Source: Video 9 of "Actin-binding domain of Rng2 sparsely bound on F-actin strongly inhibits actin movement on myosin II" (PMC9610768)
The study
Rng2 is an IQGAP protein of the fission yeast contractile ring. The authors mix its purified calponin-homology actin-binding domain (Rng2CHD) with rabbit skeletal muscle actin filaments, and test in vitro what it does to filament structure and to filament movement on myosin.

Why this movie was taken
It is part of the high-speed atomic force microscopy (HS-AFM) look at single filaments, here at the highest Rng2CHD concentration used (label: 5.71 µM; actin 0.59 µM). No cells and no fluorescence. The proteins were premixed for at least 10 min, then the filaments were loosely held on a positively charged lipid bilayer on mica. Brighter colour means taller; in a normal filament the tallest points recur every half turn of the two-stranded helix. Left: HS-AFM image. Right ("Filtered"): the same field after a Laplacian-of-Gaussian filter that enhances fine features. One image per second; printed clock 0 to 24 s; playback 10×. Scale bars 25 nm. The frames supplied show no untreated control.

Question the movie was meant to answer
What does the structure of actin filaments look like, over seconds, with a high concentration of Rng2CHD?

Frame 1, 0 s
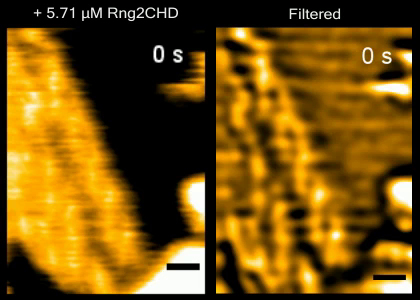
Actin filaments are two strands of subunits wound around each other, so an AFM tip normally meets a tall crossover every half turn, about 36 nm. In fission yeast, Rng2 helps build the contractile ring, where myosin II pulls on such filaments. Here only its actin-binding domain is present, at nearly ten molecules per actin; the authors' companion movie estimates about 85% of sites filled at this dose. The experiment asks whether the filaments keep their helix and hold together over seconds. Because mixing took place at least 10 minutes earlier, this is an established state, not the onset of binding, though single molecules may still come and go.

At 0 s the actin is gathered into a raft tens of nanometres across, far wider than one filament of roughly 8 nm, so several filaments probably lie side by side. That packing need not be bundling by Rng2CHD: untreated filaments in the companion movie also lie side by side, so crowding on the charged lipid may be enough. The filtered view resolves uneven, beaded strands along the raft, separated by small gaps, and near its lower free edge neighbouring strands seem to diverge. I cannot follow a regular series of crossovers. The helix may therefore be altered, but packing, bound protein and tip blurring could also hide it. Whether these strands are whole filaments or separated strands of one filament is unresolved, and the very tall neighbouring masses remain unidentified.

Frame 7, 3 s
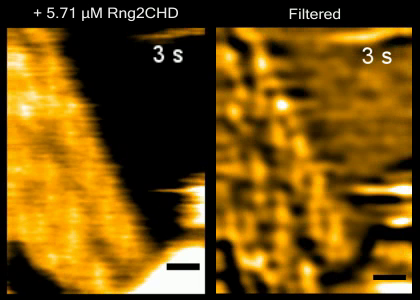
The actin raft holds together over these three seconds. Its free edge keeps its course, and no filament visibly peels away or breaks, so the contacts between filaments, or between actin and lipid, outlast single scans. The bilayer could be doing some of that holding.

Much of the fine structure inside the raft also survives from one scan to the next, so it belongs largely to the filaments and is not just scan noise. Near the free edge the filtered view repeatedly shows short, roughly parallel strands with gaps between them, about 10-15 nm apart. That is wider than the two strands of an ordinary filament, so they may be neighbouring filaments, or strands of one filament spread apart. The outermost row shows a partial repeat: at 2 s it carries five tall beads about 32-37 nm apart, close to a helical half turn. By 3 s the lower two stand some 7-8 nm from those places, so the beads are not rigidly fixed. Thermal motion, exchange of Rng2CHD or scan error could each explain this.

The smaller tall mass beside the raft turns ragged by 2-3 s, as if it moved while being scanned. It is probably loosely attached protein, unlike the steadier raft.

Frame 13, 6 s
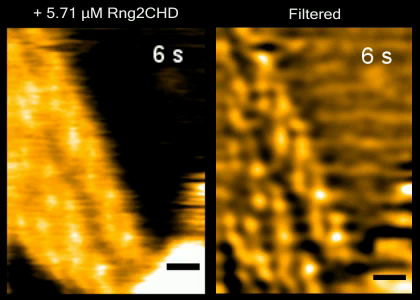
The raft still behaves as one assembly, with no filament sliding out or breaking, and its free edge shifts by only a few nanometres. Its internal division shows more clearly by 5-6 s: a lengthwise groove sets off a band along the free edge, roughly 25-30 nm wide. Within it the filtered view shows two beaded rows about 14 nm apart. Untreated filaments in the authors' companion movie lie about 12 nm apart, so this spacing fits two adjacent filaments better than the strands of one intact filament. Part of the groove was already present at 3 s, so the filaments need not have just separated.

The outermost row probably reports a helical repeat. At 6 s it again carries five tall beads, about 34-40 nm apart, with weaker bumps between some of them. The lowest bead returns to within a few nanometres of its earlier place in most scans, though at 3 s it stood about 7-8 nm away, so it could be a real crossover or stably held protein. The gaps vary too much for one scan to give an exact pitch.

The smaller tall mass fills in at 4 s and is ragged again by 5-6 s, consistent with loose attachment.

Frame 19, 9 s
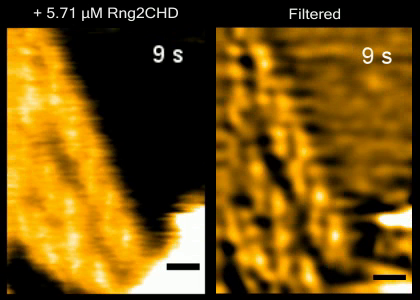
The raft is loosening slightly inside while staying anchored at its edge. The lengthwise groove deepens in mid-raft at 8-9 s, becoming a slot roughly 50 nm long, while the strands beyond its upper end still look joined. The free-edge band does not swing outward as it opens, so a filament peeling off is unlikely. Bound protein may instead have left the groove, or a filament on the inner side may have shifted; the tip simply reaching deeper on these scans could look the same.

The outermost row keeps its series of tall beads through this change. The gap between its lowest two is about 34 nm at 6 s, narrows to about 29 nm at 8 s and is about 32 nm at 9 s, while the beads above them mostly lie 35-40 nm apart. This filament may therefore keep a near-normal helix locally, with crossovers that wander by several nanometres. Stably bound protein could also give this spacing.

The smaller tall mass stays ragged, then merges with the larger one at 9 s without dragging the raft, again as loosely held material would.

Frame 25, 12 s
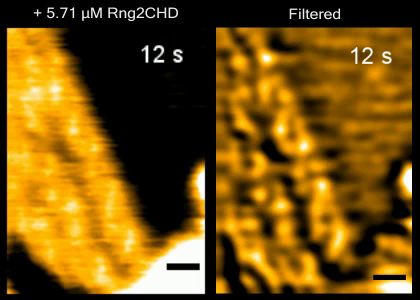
The deep slot that opened inside the actin raft partly closes again, so it was a reversible fluctuation and not the start of a split. It breaks into shorter gaps at 10-11 s and leaves one short opening by 12 s, though a shallow groove persists. Small lateral movements of filaments or rebinding of Rng2CHD could fill it, as could variable tip depth. The free edge holds its course.

The second-lowest bead of the outer row shifts about 7-8 nm between 10 and 11 s, changing its spacing from the lowest bead from about 33-35 to 39-42 nm. A third bead lies 32-37 nm beyond it. The average stays near a normal half turn, but the spacing is not fixed, so the helix may be flexing or bound protein relocating.

At 12 s the band's two rows join at intervals around small gaps. These loops could be bridged neighbouring filaments or locally spread strands of one, so the row spacing alone does not settle which they are.

The smaller tall mass detaches again from the larger one.

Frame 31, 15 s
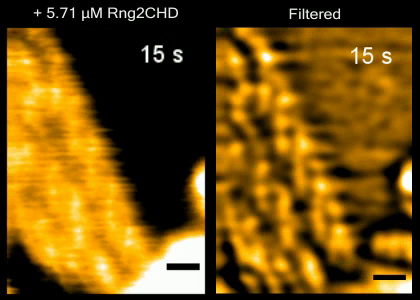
The outermost actin filament probably keeps much of its two-stranded helix despite the excess Rng2CHD. By 15 s its row carries five tall beads spaced about 35-37 nm apart, close to a normal half turn. At 12 s the same gaps alternated between roughly 33 and 41 nm, yet the whole five-bead stretch stays near 143-149 nm from 12 to 15 s. Individual crossovers therefore seem to wander by several nanometres around a stable mean, through local twisting, exchange of bound protein or tip error. Such scatter need not mean that Rng2CHD disturbs the helix: bare actin imaged by HS-AFM on a similar bilayer gives 36.8 ± 4.3 nm, with up to about 3 nm of measurement error [PMC4337605]. A change in pitch of a few percent would be lost in it.

This clearest repeat so far favours two bridged neighbouring filaments over spread strands, because separated strands should lose their crossovers, though regularly bound protein could imitate them.

The groove beside this band deepens at 13 s and grows patchy by 15 s, another reversible fluctuation while the raft holds.

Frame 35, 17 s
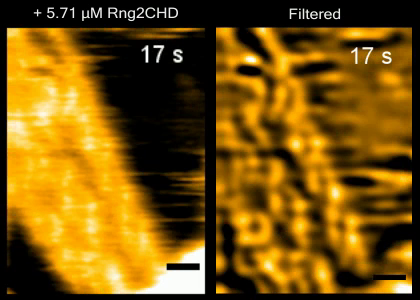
The actin raft stays intact while its position in the field shifts by about 10-12 nm, mostly between 16 and 17 s. Outer beads, inner beads and the tall mass all move the same way, so sample drift relative to the scanner, or sliding of the underlying bilayer, is likelier than active filament movement. No motor protein is listed in this sample. Neighbouring filaments keep their arrangement through the shift, which fits stable contacts within the raft.

This motion weakens my pitch estimate: the five-bead stretch shortens to about 134 nm at 16 s, so it is not constant, as I said. The lowest two gaps go from roughly 31 nm at 16 s to 38-40 nm at 17 s, probably because drift compresses or stretches each scan. A near-normal helix remains plausible, but the upper beads are no longer distinct.

The smaller tall mass probably left the field with the shift, so its disappearance does not show that it detached or dissolved.

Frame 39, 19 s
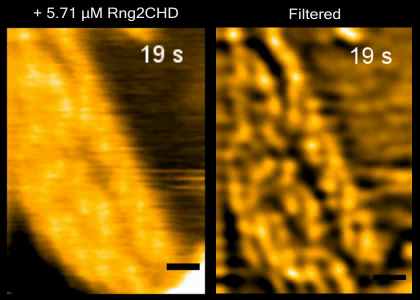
The actin raft moves another 10-12 nm, mostly between 18 and 19 s, again as one body. Outer beads, inner beads and the large tall mass all shift the same way, so sample or bilayer drift still explains it better than filament sliding.

The drift offers a useful test of the fine structure. The small gap beside the lowest bead of the outer row travels with that bead, so it probably belongs to the filaments, with the two rows joined around it. A ring deeper in the raft at 17 s is gone by 18 s, so not every loop is a lasting structure.

The groove also opens in two stretches by 19 s: a slot at least 35 nm long near the raft's upper end, and another in mid-raft nearly 50 nm long, with the strands still joined between them. The raft therefore loosens locally without splitting, though part of both openings was already visible at 17-18 s.

The lowest two bead gaps shrink from about 37-40 to 32-34 nm, probably scan distortion by drift, so I cannot read a pitch change from them.

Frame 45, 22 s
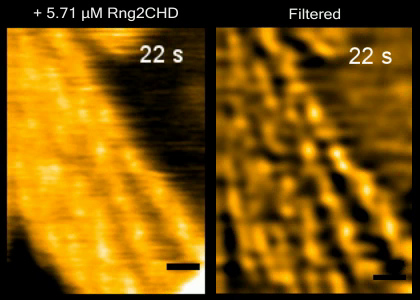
The outermost actin filament appears to splay away from the raft, the first clear relative movement within the assembly. Little changes at 20 s. At 21 s the upper free edge becomes jagged, as if filaments were moving during the scan, and by 22 s the lower free edge stands about 20-25 nm farther out while the opposite edge stays put. The second row keeps its line between 21 and 22 s, so the outer row has left its side. Drift would carry both rows together, so the contacts between these filaments seem weaker than I suggested at 17 s. Thermal motion or tip pushing could have broken them.

The outer row, now up to 28-30 nm from its neighbour, still carries tall points roughly 33-36 nm apart, with one apparently doubled. This suggests a whole filament keeping a near-normal helix, rather than one separated strand, but it is a single scan, and the second row's gaps are uneven, about 40 and 27 nm. Thin links remain across the gap, possibly bound protein. Because the change happens within one second, I cannot exclude a different filament having moved into this edge.

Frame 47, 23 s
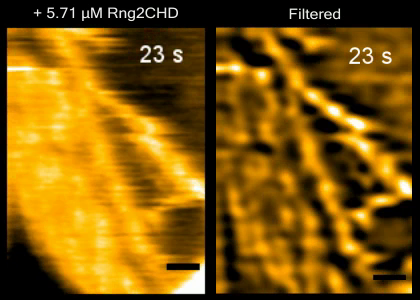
The outermost actin filament peels farther from the raft, confirming that its side contacts can fail even in excess Rng2CHD. By 23 s it leaves the free edge at a shared upper junction, diverges by roughly 25-30°, and stands up to about 60 nm from the neighbouring row. That row barely moves, so whole-sample drift cannot explain the gap. Upper attachments evidently still hold, while thermal motion or tip pushing probably drives the freed stretch.

The filament also seems to move during the scan: its course jumps sideways partway down, and a thin slanting trace runs back toward the raft. That trace could be the filament snapping back, or a remaining link or second strand.

I gave the helix too much support at 22 s: the filtered tall points now lie about 18-23 nm apart, well short of a normal half turn. Motion distorts this spacing, so neither a near-normal helix nor a separated single strand is established.

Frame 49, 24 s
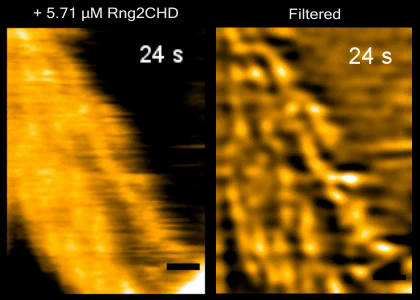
The peeled actin filament does not stay out. By 24 s its separate arm is gone, and the upper free edge is a broad, ragged slope, so the filament probably swung back against the raft within a second. It could instead have broken off or left the scanned area. Isolated single-line streaks beyond the edge suggest loose material touching the tip, but do not identify it.

Lower down, an outer row now stands about 35-40 nm from the inner raft row, which keeps its place. It is either the returning filament or the former neighbour, carried outward by about 12-16 nm. Its sideways jumps and jagged outline imply movement during the scan, and its tall points, about 17-21 nm apart, give no reliable half turn.

Over 24 s, then, actin with excess Rng2CHD remains assembled, but its side contacts yield and perhaps re-form. Untreated filaments in the authors' companion movie also pack side by side, so the raft itself need not come from Rng2CHD. This movie has no untreated filaments of its own, so I cannot attribute the splaying or any helical change to the added protein.

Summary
Actin filaments are two-stranded helices. Here they were premixed with a large excess of Rng2's actin-binding domain, so the movie shows an established state, probably heavily decorated, on a bilayer. From 0 s the actin forms a raft of beaded rows, probably side-by-side filaments; two rows at the free edge lie about 14 nm apart. Much of the fine pattern persists from scan to scan. A lengthwise groove opens inside the raft at 8-9 s, largely closes by 12 s, deepens again at 13 s and reopens in two stretches by 19 s, so the internal spacing fluctuates without the raft splitting. The outermost row repeatedly shows five tall points, most evenly at 15 s, about 35-37 nm apart and near a normal half turn. At 16-19 s the raft shifts as one body, best explained by sample or bilayer drift. At 22 s an outer filament appears to stand away from its neighbour, and at 23 s it peels farther from an upper junction. By 24 s its separate arm is gone, probably because it swung back, although breakage or leaving the field is possible. Thermal motion or tip pushing could drive these changes.

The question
The movie answers this partly. With high Rng2CHD, actin persists as beaded rows in a raft whose side contacts loosen over seconds (8-9, 19, 22-24 s). The best helical evidence is the outer row at 15 s, with support at 2, 6 and 22 s: tall points mostly 32-40 nm apart fit a whole filament with a near-normal half turn. Bare actin on a similar bilayer scatters almost as much, 36.8 ± 4.3 nm [PMC4337605]. The 17-24 nm spacings at 23-24 s come from a moving filament. The authors' companion movie shows a dominant repeat of about 33-34 nm in untreated filaments and 30-31 nm at this Rng2CHD concentration. Measured the same way, this raft gives about 32-35 nm, with roughly 3 nm of scatter between scans, so it neither shows nor excludes so modest a shortening. Local strand separation cannot be excluded either, and regularly bound protein could imitate crossovers. With no untreated filaments in this movie, no feature can be assigned to Rng2CHD.

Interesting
1. Filaments lie in a raft throughout, but untreated filaments in the companion movie also pack side by side, about 12 nm apart. Crowding on the charged lipid may therefore suffice; the corresponding fragment of mammalian IQGAP1 is reported not to bundle actin [PMC8315802]. I am fairly sure of the packing, and less sure that Rng2CHD adds nothing. Test: low-speed sedimentation or electron microscopy in solution, where there is no lipid.

2. At 22-23 s an outer filament separates along part of its length while an upper junction holds. Side contacts may be weak, and may re-form. I am moderately sure of the separation, less of the return at 24 s. Test: vary tip force and Rng2CHD concentration, and count separations and returns in longer movies, with untreated rafts alongside.

3. At 22 s tall points in the two outer rows lie nearly level along the scan direction. This need not mean that Rng2CHD bridges match the helical phases, because neighbouring untreated filaments in the companion movie also line up their peaks within a few nanometres. Packing alone could favour it. Confidence is low: this is one scan, and scan-line noise or chance could align them. Test: rotate the scan direction and compare phases across many filament pairs with and without Rng2CHD.

